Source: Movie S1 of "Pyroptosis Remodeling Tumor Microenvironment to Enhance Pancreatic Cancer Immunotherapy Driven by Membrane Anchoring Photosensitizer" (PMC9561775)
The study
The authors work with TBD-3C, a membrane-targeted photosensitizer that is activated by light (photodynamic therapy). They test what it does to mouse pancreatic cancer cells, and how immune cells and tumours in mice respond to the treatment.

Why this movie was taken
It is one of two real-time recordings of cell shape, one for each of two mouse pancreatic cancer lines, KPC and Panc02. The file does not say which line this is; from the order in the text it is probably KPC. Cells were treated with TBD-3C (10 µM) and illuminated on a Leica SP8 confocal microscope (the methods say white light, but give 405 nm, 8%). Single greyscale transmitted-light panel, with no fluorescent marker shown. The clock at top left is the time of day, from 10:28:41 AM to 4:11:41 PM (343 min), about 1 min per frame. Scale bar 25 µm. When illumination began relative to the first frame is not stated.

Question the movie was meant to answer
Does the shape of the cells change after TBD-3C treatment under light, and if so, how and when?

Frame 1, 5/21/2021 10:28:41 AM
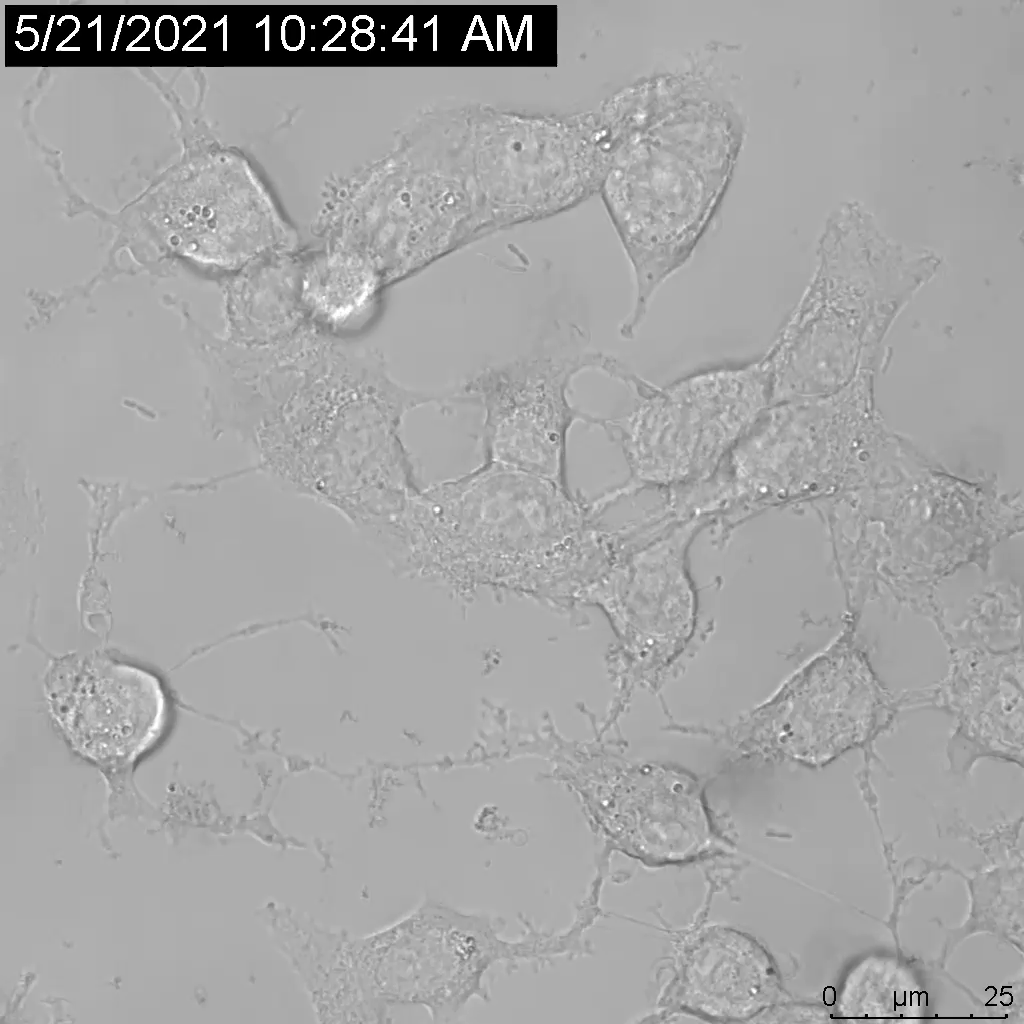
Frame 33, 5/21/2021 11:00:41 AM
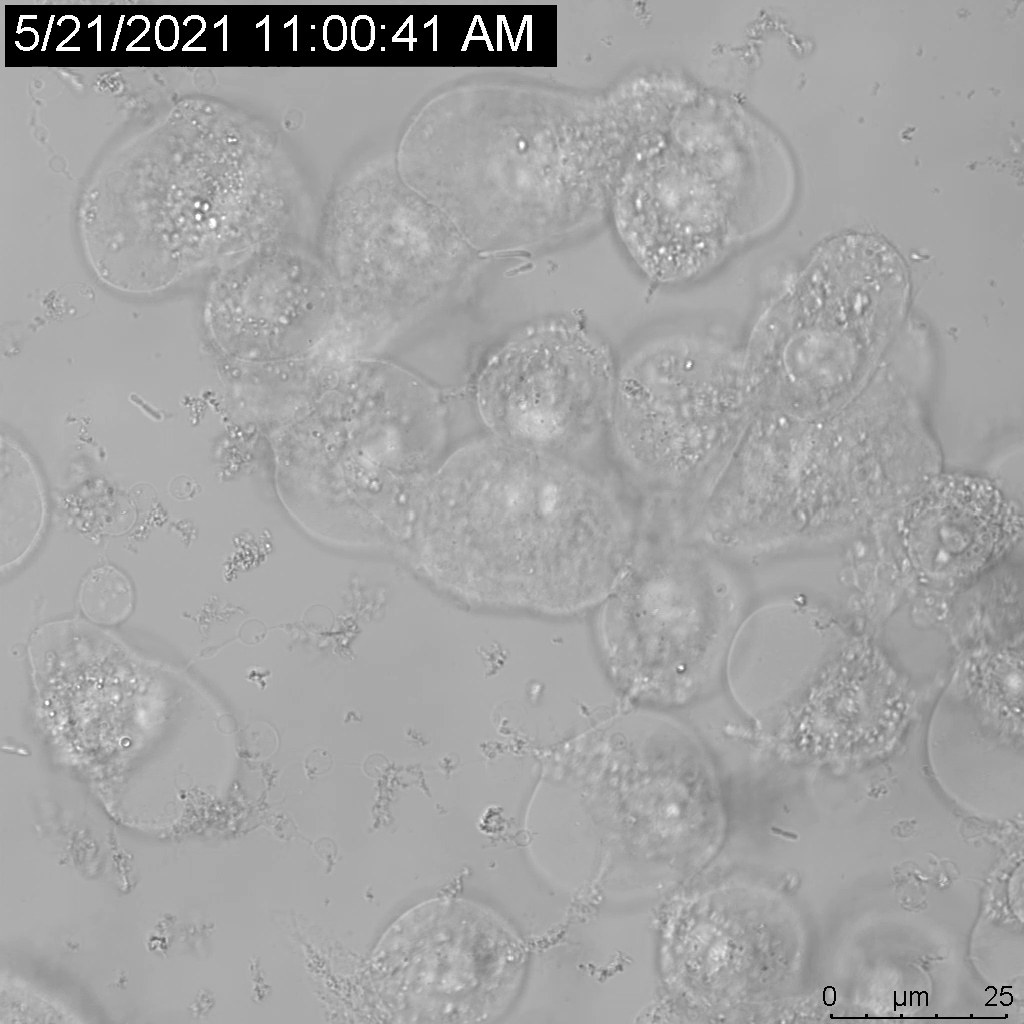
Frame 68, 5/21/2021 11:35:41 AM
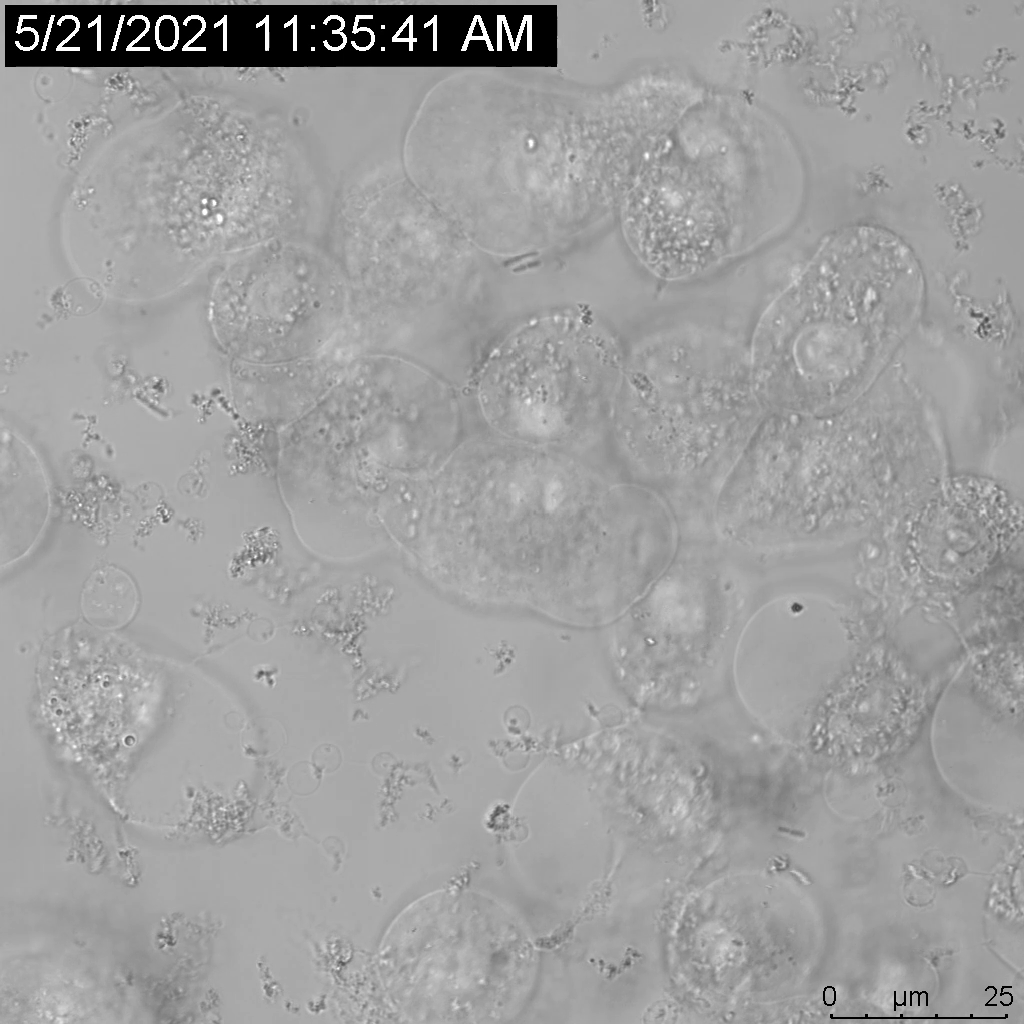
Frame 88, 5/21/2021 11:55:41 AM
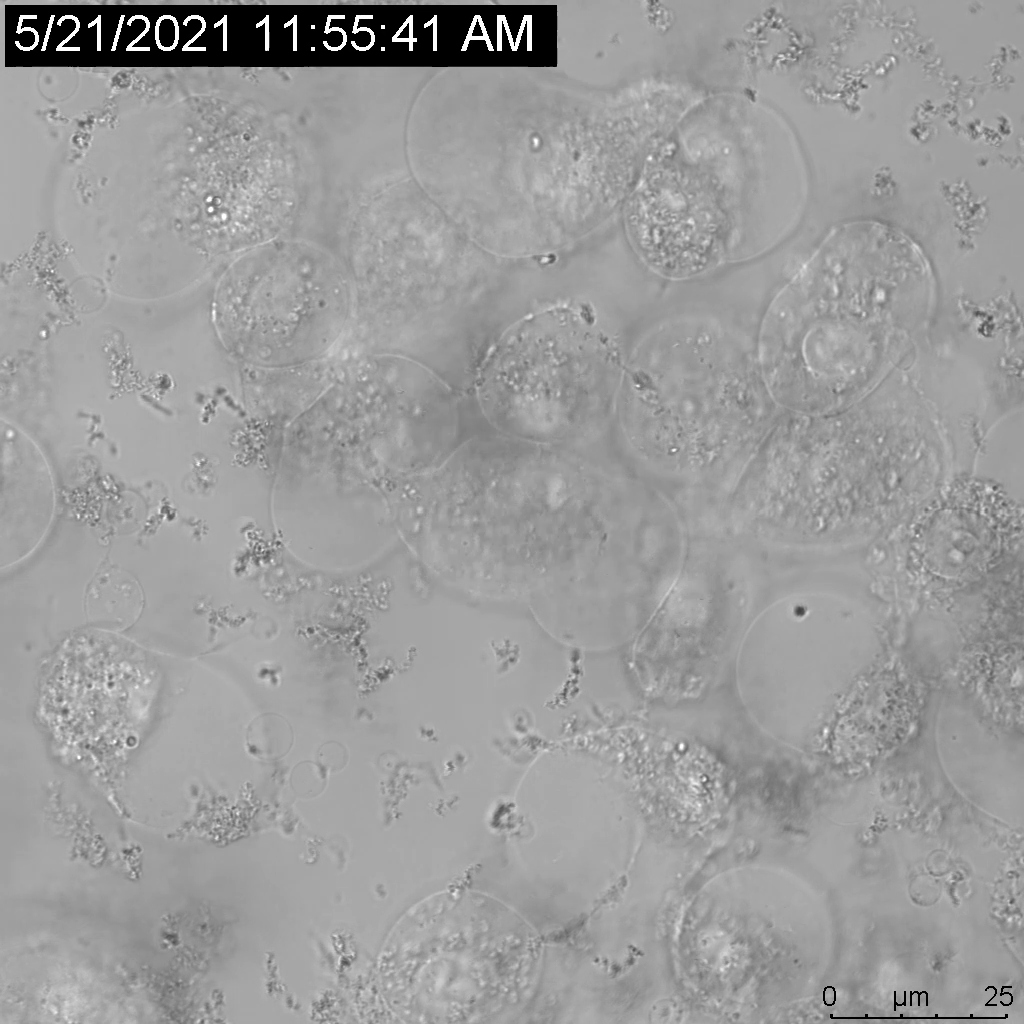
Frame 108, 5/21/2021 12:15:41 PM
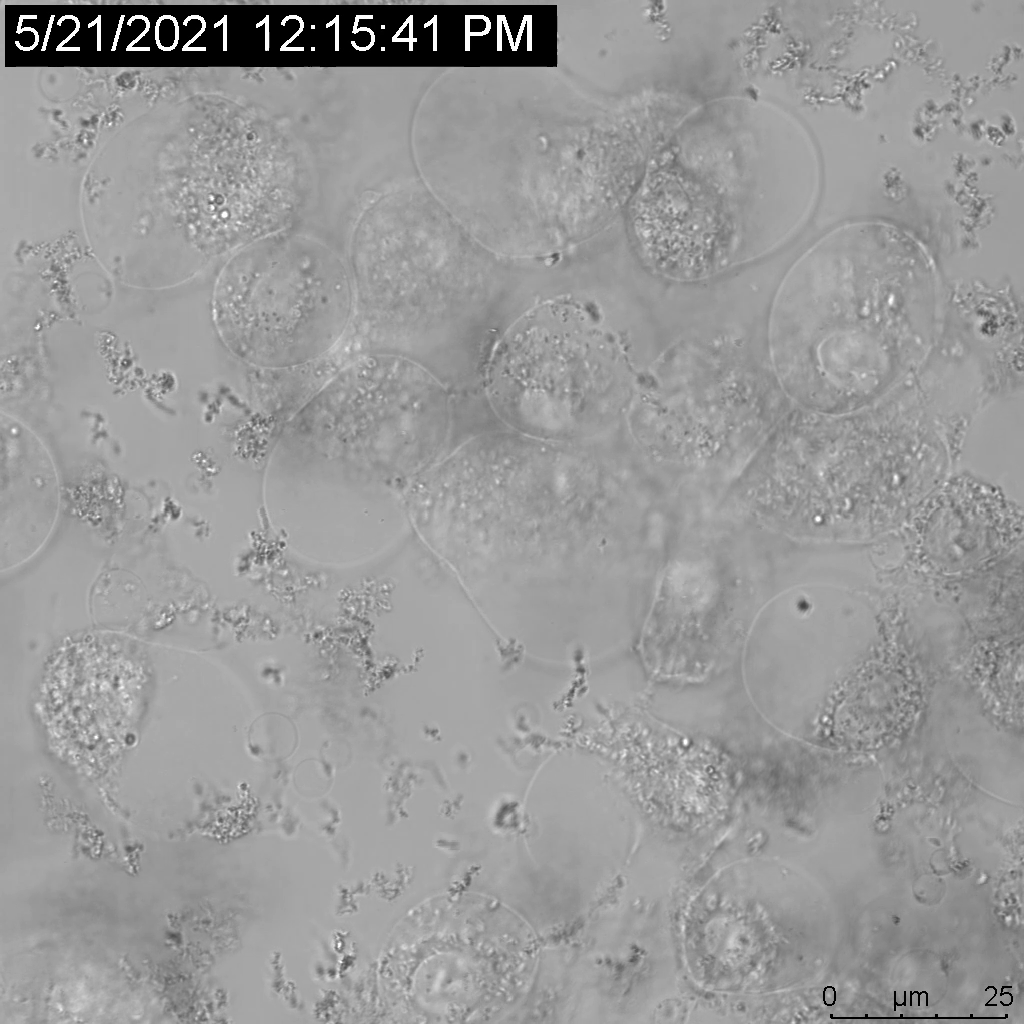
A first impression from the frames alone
Rod-like bodies present from the first frame, with clusters that build up for hours: possible living bacteria in a photodynamic assay. Seen: a rod a few µm long lies in the gap in the first frame. By about 10:47 to 11:00 it appears as a V or pair, and by 11:26 as two parallel rods of similar length, until the group changes near 11:55. Over the field, granular chains and clusters go from sparse to dense. Known: rods that become parallel pairs and then clusters are typical of dividing bacteria, and Gram-negative outer membranes often resist photosensitisers that kill mammalian cells. Inference: part of the build-up could be growth or aggregation of bacteria as well as settling clumps. If so, the later phase (leak, deflation, no recovery) could be influenced by bacterial toxins or LPS, which matters because LPS can drive caspase-11 pyroptosis. The first balloons at 10:34 appear while rods are still few, so bacteria are an unlikely sole cause of the first wave. Notes earlier treated the clumps mainly as settled debris.

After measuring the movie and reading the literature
Bacteria-like rods contaminate a cancer-treatment movie
Jointed rods that look like bacteria are in the dish from the first frame, and sightings of free-floating ones rise about six-fold over four hours while the cancer cells die; the dense clumps on the glass look like settled debris, and no rod was seen to grow or divide.

No rod was seen to divide, and nothing here identifies the rods by culture or DNA. By shape they are nevertheless almost certainly bacteria. They are in frame 1, before the cancer cells swell, at all three sites examined. They are about 0.7-0.8 µm wide with round ends and sharp septa, and the longer ones bend and pivot. Crystals do not flex like this, and cell fragments would not precede the damage.

The account of the rod pair is wrong. Both arms of the V exist in frame 1. The longer arm has a short end segment, attached in frame 45 and not seen in frame 46, which leaves two similar rods. Neither of two attached rods grew appreciably: 3.67 to 3.90 µm over 76 minutes, and 5.06 to 5.14 µm between the 21-30 and 51-60 minute bins. The same measurement recovered a 30% artificial stretch.

The clumps are something else. In three of three regions their area rises mainly in jumps as pieces land; their texture is granular, and the one isolated clump showed no net growth. Settled debris, perhaps with drug aggregate, fits best.

One sign does point towards growth. In a fixed clear area, sharp one-frame sightings of free rods ran 9, 4, 16, 25, 17, 36, 56 over seven 39-minute bins. In Movie S2 the same test in nearly three times the area ran 22, 9, 17, 9, 7, 15, 6, and its first value comes from a focus jump. Sightings are not individuals, two bins dip, and convection, detachment or slower motion could raise them. I put growth somewhere in the dish at only 55%. Arrest of rods within the laser-scanned field, with growth elsewhere, would fit both results, but is untested.

Bacteria probably did not start the cell death. Swelling begins within minutes while rods are few, and the cells of Movie S2 swell without clear rods. A late contribution is untested. It would matter because the paper's readout is caspase-1 and gasdermin D, although those assays were separate experiments and nothing shows that their cultures were contaminated.

The paper mentions no contamination or sterility test, and leaves unclear whether KPC medium held antibiotics. Figs 1, S2, S3 and S4 show no resolvable rods. The nearest outside paper opened, PMC10658525, used deliberate bacteria and a different compound. This is one contaminated recording of two opened: a new case of an ordinary problem.

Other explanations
1. Drug crystals: about 3%. For: an aggregating dye, present from the start. Against: septa, flexing, uniform width, none clear in Movie S2 with the same 10 µM. A cell-free well with drug and light does not exist here.
2. Cell fragments: about 2%. For: broken processes and vesicles abound. Against: rods precede swelling, sit alone on glass and keep a two-segment form for over an hour.
3. Free-rod rise without growth (convection, detachment, focal plane, repeat sightings of a few rods): about 45%. For: 0 of 2 attached rods grew; sightings are not individuals; dips in two bins. Against: fixed area, duplicates removed, ends before the focus shift at 300.
4. Clusters are microcolonies: about 10%. For: they enlarge for hours, with slow drift between steps. Against: jumps, granular texture, isolated clump static.
5. Yeast or fungus: under 2%; too thin, no buds or branches.

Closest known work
PMC9561775 (source, opened): same recording, reports swelling only.
PMC10658525 (opened in passages), the nearest opened outside paper: an AIE photosensitizer that kills bacteria while sparing mammalian cells and binds Gram-negatives less. Same: selectivity between bacteria and mammalian cells. Differs: opposite direction, other compound, deliberate bacteria.
PMC13719150, PMC5889780 (abstract openings only): contamination of cell cultures is a known risk that distorts data.
PMC6410618 (abstract only): review of antibacterial photodynamic therapy.
Left as new: only that this published recording contains bacteria-like rods, and that free rods become more frequent during it. No report of this was found in four searches, limited to open PMC titles and abstracts.

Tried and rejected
A simple threshold length tracker lost rods as brightness drifted and later picked up other objects; replaced by local-background measurement with a stretch control. First transient detector fired on cell edges and focus jumps; narrowed to flat medium (whole-field doubling fit ~112 min, not relied on because its clear area shrinks), then a fixed area, then duplicates removed, sharp hits only, and the same test in Movie S2. Two scripts gave no result. 'One rod divides into a parallel pair' rejected. Not possible here: culture, 16S, DNA stain, cell-free drug-and-light well.

